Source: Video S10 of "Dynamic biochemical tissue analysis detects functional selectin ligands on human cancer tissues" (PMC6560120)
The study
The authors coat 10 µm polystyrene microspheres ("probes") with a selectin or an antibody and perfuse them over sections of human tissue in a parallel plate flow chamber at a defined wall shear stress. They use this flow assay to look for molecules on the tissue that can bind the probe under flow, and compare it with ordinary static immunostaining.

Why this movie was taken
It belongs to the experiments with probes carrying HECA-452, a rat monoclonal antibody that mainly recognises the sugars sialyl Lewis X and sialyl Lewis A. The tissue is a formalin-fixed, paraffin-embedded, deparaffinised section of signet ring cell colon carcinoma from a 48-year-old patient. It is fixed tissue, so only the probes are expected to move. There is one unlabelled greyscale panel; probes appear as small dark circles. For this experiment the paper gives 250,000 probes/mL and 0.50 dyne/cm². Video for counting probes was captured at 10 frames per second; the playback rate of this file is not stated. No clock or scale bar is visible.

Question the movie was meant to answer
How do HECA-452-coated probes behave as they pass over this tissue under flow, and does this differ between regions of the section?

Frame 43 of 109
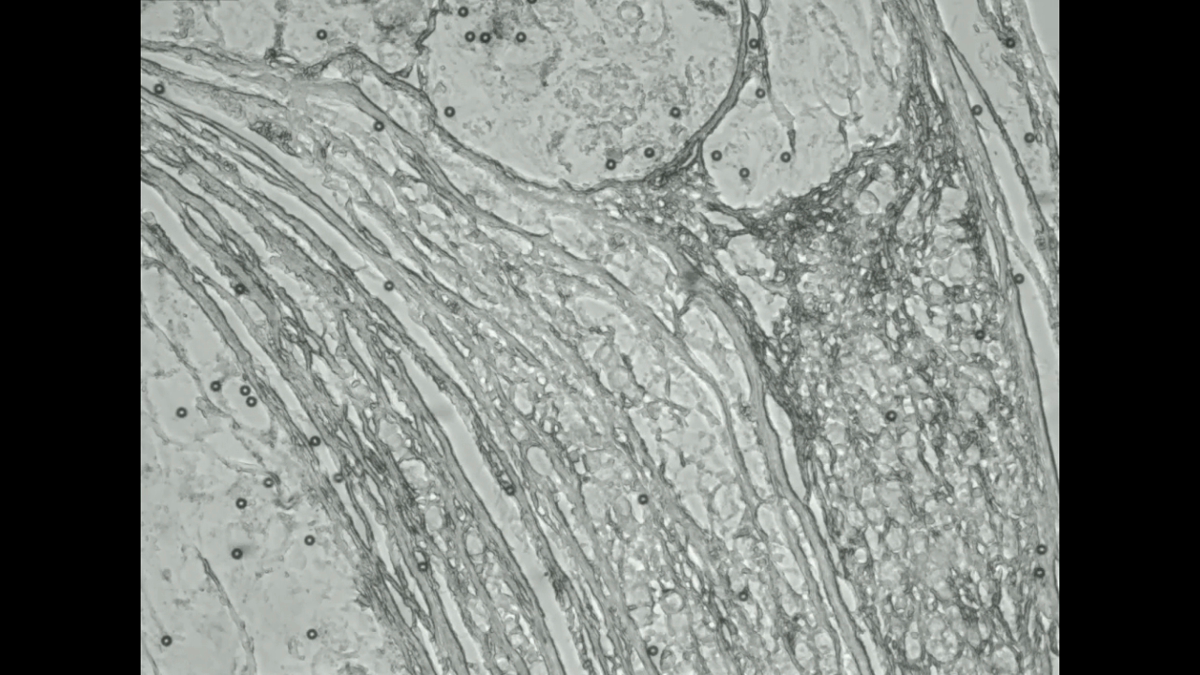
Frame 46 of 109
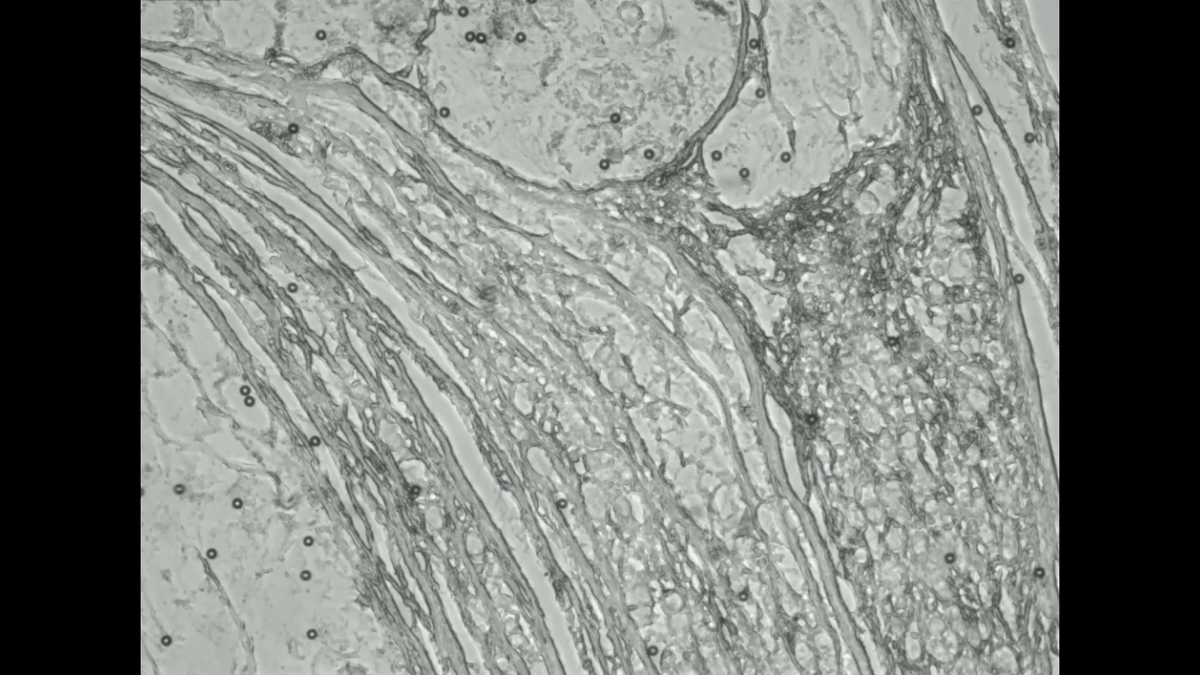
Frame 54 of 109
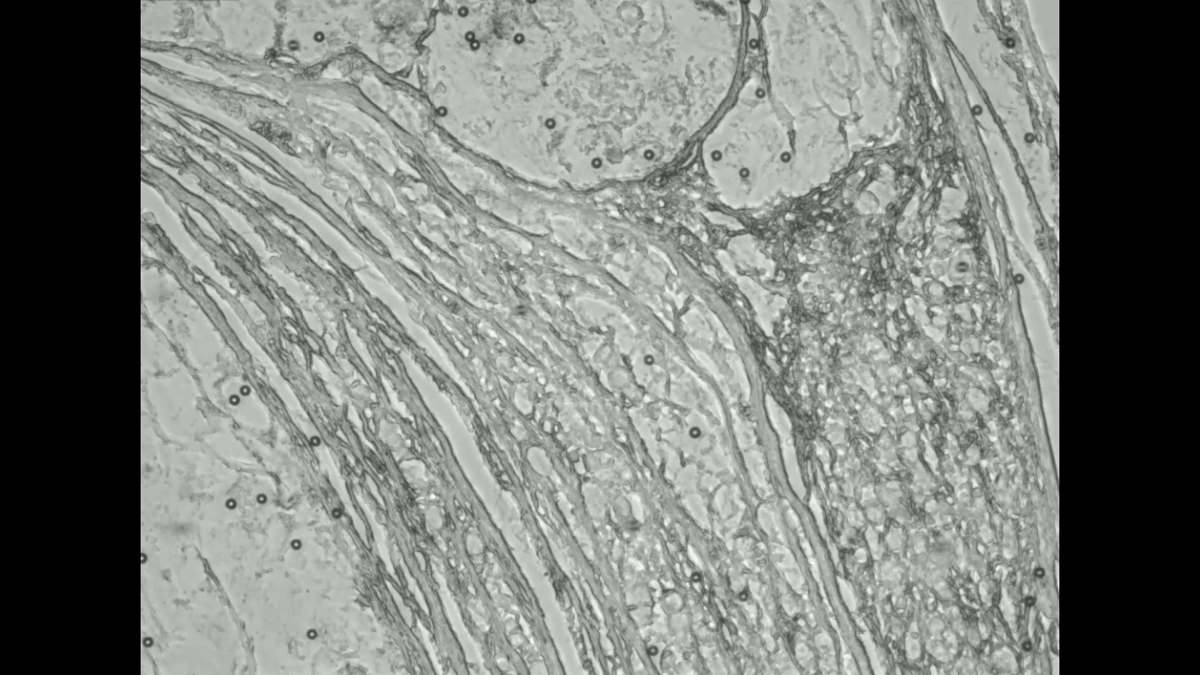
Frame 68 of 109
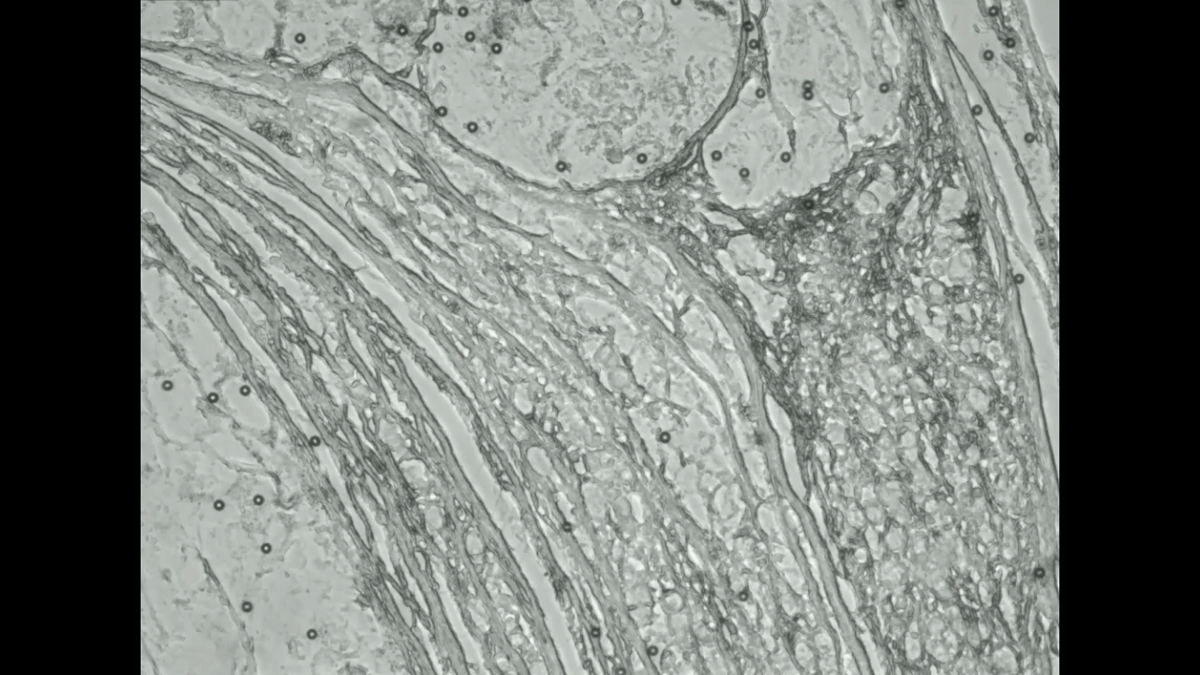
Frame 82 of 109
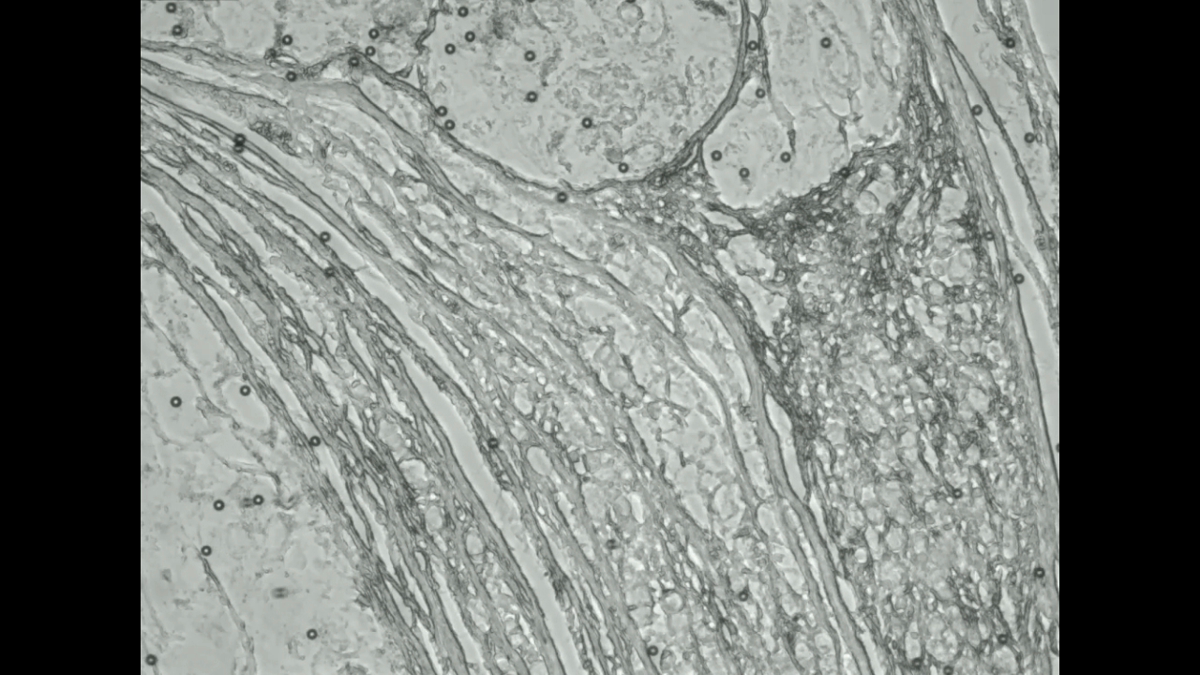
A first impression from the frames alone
Two probes brake at nearly the same point, while one passing less than about a diameter away is not slowed. The second newcomer brakes sharply over the wispy contents (frames 46-50). About thirty frames later another arrival falls from about two diameters per frame to a few tenths at the same place (frames 78-81), within roughly half a diameter by eye. The first newcomer crossed about one diameter to the side (frames 34-38) and kept its speed. Earlier notes called capture in this compartment chance. This pair suggests a fixed micrometre-scale hot spot instead, probably a mucin strand rich in HECA-452 sugar or a small step in relief. There are only two captures.

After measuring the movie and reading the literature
Two antibody beads slow at one tissue spot
Two antibody-coated beads that crossed the same cancer section 31 frames apart both slowed sharply within about 2 micrometres of the same point, which may mark a small sticky place, but two beads cannot prove it and patchy stickiness on this kind of tissue was already published.

The question is whether one small place in a mucin-like compartment catches antibody-coated beads repeatedly. The limits come first: only two probes did this, the site was picked after seeing it, no second HECA-452 movie of this field exists, and stain or surface height of this same section is not available.

The observation itself holds. On a motionless field, two probes enter 31 frames apart at the same 31 px/frame and each loses over 90% of that speed between x=660 and x=603, at y=118 and 119.5. A third with matching entry speed passes 10 px, 0.85 diameter, to the side and is not slowed. The slowing is spread over 40-60 px, so it is a zone along the flow, and the first probe escapes after about five frames.

Others contradict a trap for everything. Of five probes crossing within 8 px in this movie, two brake and three do not, one of them within about 1 px. Those three move at 40-43 px/frame; I infer they ride higher and do not test the surface.

Placing brakes at random along their own paths gives so close a pair in 0.1-0.9% of draws under six brake definitions. Under three stricter definitions the second probe no longer counts and nothing remains (p 0.44-0.88). The clustering is therefore suggestive and fragile.

Three other movies show the same field. In S6, with control-like few probes, four of four crossings at or near the point are unslowed, which argues against plain relief, although those probes are slightly faster. In S4, with P-selectin probes, none of 15 brakes in the compartment lies at the point, the nearest being 32 px away, and one probe of similar entry speed passes 6 px aside unslowed. Slow P-selectin rollers pause close by, but also at many other sites. S5 has no traffic there.

I favour local capture at the upstream edge of adhesive luminal material, about even odds, with chance tethering on broadly sticky material as the main rival. What is seen is coincident slowing; ligand, mucin strand and relief are untested. The serial-section stain in Figure 4 has an arc nearby, but alignment by eye cannot place it.

The passages and figures read in the source paper do not report repeated capture sites. Its predecessor PMC5345883 already mapped localised slow-rolling regions on signet ring carcinoma with L-selectin beads. What remains new is a two-event example with another probe. More probes over the same section, then staining and height mapping, would decide.

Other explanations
1) Chance coincidence of two tethers on a shared streamline over broadly adhesive material (about 35%). For: 2 events, post hoc, threshold-dependent p. Slow-probe density near the point is at the 94.7th percentile of sites in this movie, which includes the two brakers themselves, and only the 59.6th in S4. Against: about 2% for one pair on one path within 3 px. 2) Step in relief or wall friction without ligand (about 12%). For: gradual slowing; no height map. Against: 4 control crossings unslowed, though their steps (about 36-40 px with irregular double steps) suggest they ride slightly higher, so the control is imperfect. 3) Lane speed or height alone decides who brakes (about 3% as full explanation, but a real contributor): within 8 px, 2 of 2 slow-lane probes braked and 0 of 3 fast-lane ones. It does not explain why both brake at the same x, nor probe 102. In S4 a probe with entry 33.5 px/frame also crossed 6 px aside unslowed. 4) Drift, frame or encoding artefact (under 1%): checks.

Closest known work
PMC5345883 (opened by keyword passages), same assay: L-selectin microspheres on colon cancer; slow tracks cluster, and a contour map of rolling velocity on SRCC tissue shows localised low-velocity regions read as patchy ligand density or affinity, only partly matching HECA-452 stain. Same: fixed local sites of slowing on SRCC sections. What is left as new: two free-flowing HECA-452 probes braking from full near-wall speed within 2.4 px of each other, with a speed-matched miss one probe width aside. PMC6560120 (source, opened by passages): region-level comparison only. Not opened, abstract openings only: PMC6722823 (sulfatide hot-spots on platelets) and PMC5349612 (adhesion footprints of the rolling cell).

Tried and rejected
Threshold sweep of the brake test, 9 settings: p = 0.0013-0.0088 in 6, p = 0.44-0.88 in the 3 with the strict 4 px/frame limit, so the statistic is fragile. Slow-probe density as a hot-spot test: not specific. Automatic linking in S6 gave no track of 5 or more frames because steps are large and irregular; crossings were read by hand. Abrupt landings that break a track can be missed, so S4 brake counts may be low. Fig 4a could be aligned only by eye.

